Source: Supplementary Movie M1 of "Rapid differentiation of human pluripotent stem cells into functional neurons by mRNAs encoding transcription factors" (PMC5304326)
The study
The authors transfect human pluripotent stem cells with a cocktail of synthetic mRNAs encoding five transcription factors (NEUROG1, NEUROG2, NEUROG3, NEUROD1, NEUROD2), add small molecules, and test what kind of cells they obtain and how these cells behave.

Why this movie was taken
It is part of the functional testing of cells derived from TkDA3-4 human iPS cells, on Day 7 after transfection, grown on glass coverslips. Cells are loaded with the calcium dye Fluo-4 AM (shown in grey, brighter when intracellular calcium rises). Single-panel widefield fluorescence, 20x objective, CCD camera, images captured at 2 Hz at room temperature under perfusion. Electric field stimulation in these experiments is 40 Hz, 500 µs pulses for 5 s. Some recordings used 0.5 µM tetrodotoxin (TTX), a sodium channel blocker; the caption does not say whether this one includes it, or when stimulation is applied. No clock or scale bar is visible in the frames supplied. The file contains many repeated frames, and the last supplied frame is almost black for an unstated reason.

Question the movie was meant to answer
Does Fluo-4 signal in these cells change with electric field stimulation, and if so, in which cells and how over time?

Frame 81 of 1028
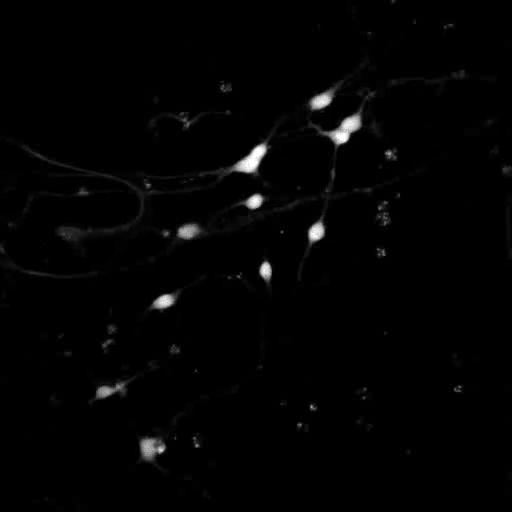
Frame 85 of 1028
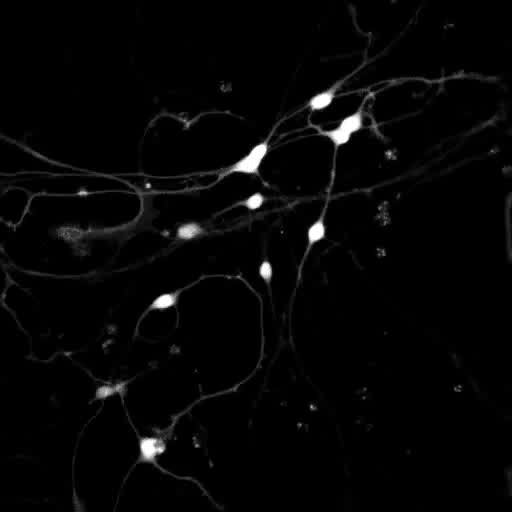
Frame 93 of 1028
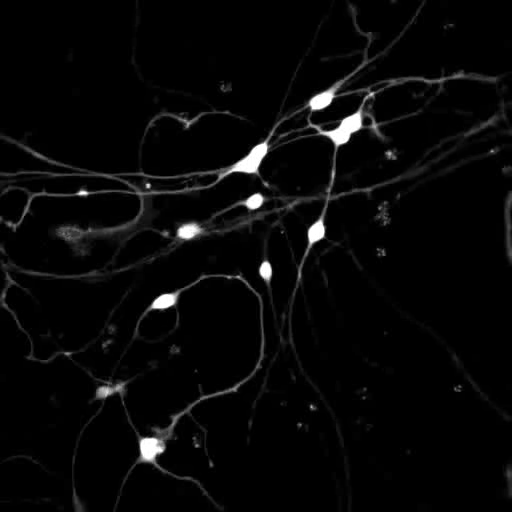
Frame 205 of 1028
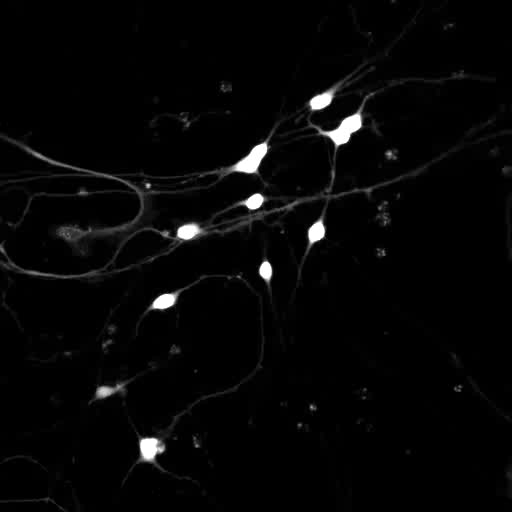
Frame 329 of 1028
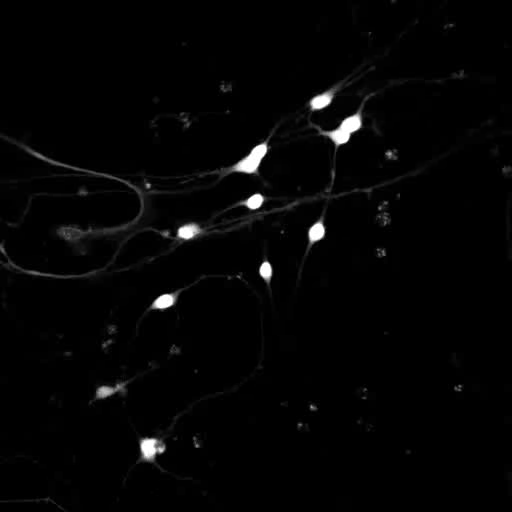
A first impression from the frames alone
Two apparently identical responses change cells in opposite directions, and the weakened cells cluster together. Seen: most neurites reach their peaks after the same delay in both rises. The oval, right-hand teardrop and lower teardrop cells nevertheless respond much less the second time, while the looping-process cell and the small cell above the blocky one respond more. The notes did not list the large triangular cell, but it also weakens: its body is fully clipped at frame 121, whereas its lower half stays grey at frames 631-687. The weakened cells lie close together, and the unchanged or stronger ones mostly surround them. Known: field excitation depends on field direction and on cell and process orientation. Inference: reversed polarity or a changed local field between trains could swap which cells are driven best. Cell-specific channel inactivation or store loading could also do it. Uniform fatigue cannot.

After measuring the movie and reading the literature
Same shock, different neurons answer second time
In one dish of week-old human stem-cell-derived neurons shocked twice about a minute apart, 4 of 12 measured cells clearly answered much more weakly the second time (a fifth probably did) and 2 of 12 answered more strongly, for reasons this movie cannot show.

The cause cannot be tested here: there is one movie, one field and two trains, with no polarity log, synaptic blocker or voltage record. What follows is a confirmed observation and a ranked inference.

Two trains about a minute apart gave similar overall brightening, yet cells changed in opposite directions. Of 12 measured somata, 4 were clearly weaker (both teardrops in the centre and right, the oval, the triangular cell), a fifth probably so, 2 stronger and 5 little changed. Ten somata clipped in train 1, so I used halos, neurites and fall times. Median neurite ratios were 0.01-0.26 in weakened cells, 0.98 in an unchanged process and about 7-8 in the small cell. Across all unclipped neurite pixels, 26% fell below half, 50% barely changed and 11% rose above 1.5 times. Drift and focus were stable.

Some measurements cut against this. The flat cell's process did not rise in dF/F (3.22 to 3.11), though its soma did. A wider oval region gave 0.74. The fifth weak soma still nearly saturated. Ratios vary along some neurites. Grouping of weakened somata is fragile: p = 0.0025 with five, 0.038 with four, 0.068 with three, all chosen after looking, and weakened neurites appear at two edges.

The likeliest cause, at about even odds, is changed recruitment of spikes in immature neurons near their limit. Four of five weak cells are low from the first images of train 2, and the paper reports that only about half the neurons fired a single spike on Day 7. Of strongly weakened neurite pixels, 56% have a near-parallel unchanged neighbour within 25 px, which argues against a purely local field change; the other 44% do not. Reversed polarity stays possible: axes here carry no sign. Uniform fatigue alone is excluded.

Figure 5a-d is this field rotated 90 degrees, and its arrowhead cell is the movie's topmost. It rises from about 2.7 to 3.5 before TTX and falls from about 3.3 to 2.9 after wash. Its later fall after the second train places the movie with the pre-TTX pair. The paper therefore plots both directions in one cell without comment, but not the divergence between cells.

Fluctuating excitability under repeated stimulation is known (PMC4077315), as is variable field recruitment. What is left is a small illustration: in this field, one trace did not represent its neighbours. Repeated unclipped trains with fixed and reversed polarity, and with synaptic blockers, would decide the cause.

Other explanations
1. Reversed polarity or changed field between trains (about 18%). For: field geometry determines excitation (PMC4506053); weak-pixel share varies with axis (36% and 32% in the 60-90 and 150-180 degree bins, 19-21% in the other four). Against: two roughly perpendicular axes are enriched, not one; near-parallel neighbours often differ; no reversal described. Axes have no sign here, so a reversal is not excluded.
2. Network, synaptic or local coupling change (about 15%). For: soma grouping; no blockers listed. Against: Day 7 cells, neighbours diverge. Untested.
3. Calcium entry, store, buffering or local ionic change without spike loss (about 10%). Against: near-complete loss in LTEAR; residual brightness not predictive. Untested.
4. TTX arrival or washout (about 2%). Movie matches the pre-TTX pair of Figure 5e by the topmost cell's later fall after train 2 (+6 s at level 244; about +5 s in 5e, about 0 in 5f by eye). TTX starts at about 145 s, after both trains.
5. Focus, drift, bleaching, display clipping (about 5%). Stable debris and unclipped neurites oppose it; compression and black-clipping still affect exact numbers.
6. Uniform fatigue: excluded as the sole cause by the small cell's 7-8-fold rise.

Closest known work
Nearest opened: PMC4077315 (passages). Cultured cortical neurons under repeated direct or synaptic stimulation show failures and slowly fluctuating excitability in single neurons. Same: response to identical stimuli changes over time. Differs: extracellular electrodes, mature cells, long series. Left as new: only the side-by-side example of opposite changes in neighbouring human induced neurons between two field trains, in one field.
PMC3796516 (opened, passages): field-stimulated rat neurons; responses vary between cells, attributed to subtype, stimulation, connectivity or segmentation. Not change within a cell.
PMC4506053 (opened, passages): field orientation determines excitation in patterned cultures; mechanism of rival 1.
PMC12320893 (opened, passages): isolated neurons, sine-wave fields, firing and excitation block; no paired trains.
PMC10060658 (opened, passages): electrically evoked calcium oscillations in iPSC glia and neurons; different effect.
PMC13124058 (search opening only): geometry and potassium switch firing during high-frequency stimulation; a lead.
Source PMC5304326 (opened): paired traces of one cell.
Ten searches found no closer paper; weak evidence of absence.

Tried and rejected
Soma amplitude: clipped. Residual calcium, train-1 size, x and y as predictors: not significant, n = 12. Drift/focus: stable. Movie as post-wash recording: suggested by topmost ring 0.90, rejected by its fall times. TTX front: rejected by timeline.
Withdrawn from my first version: (a) that the triangular cell is two cells of which only one weakened. Both halves have reduced train-2 peaks (upper 253 then 245, lower 247 then 215), and the upper neurite's mean ratio of 1.21 was inflated by overlap; its median is 0.79. Figure 5c's two peaks still suggest two somata. (b) 'Whole branch' changes: ratios vary along some. (c) 'Roughly half the cells': 4-5 of 12. (d) 'All weak cells start low': 4 of 5.
Could not run: signed polarity, blockers, voltage, repeat trains. A first skeleton run failed on a coding error and was redone.

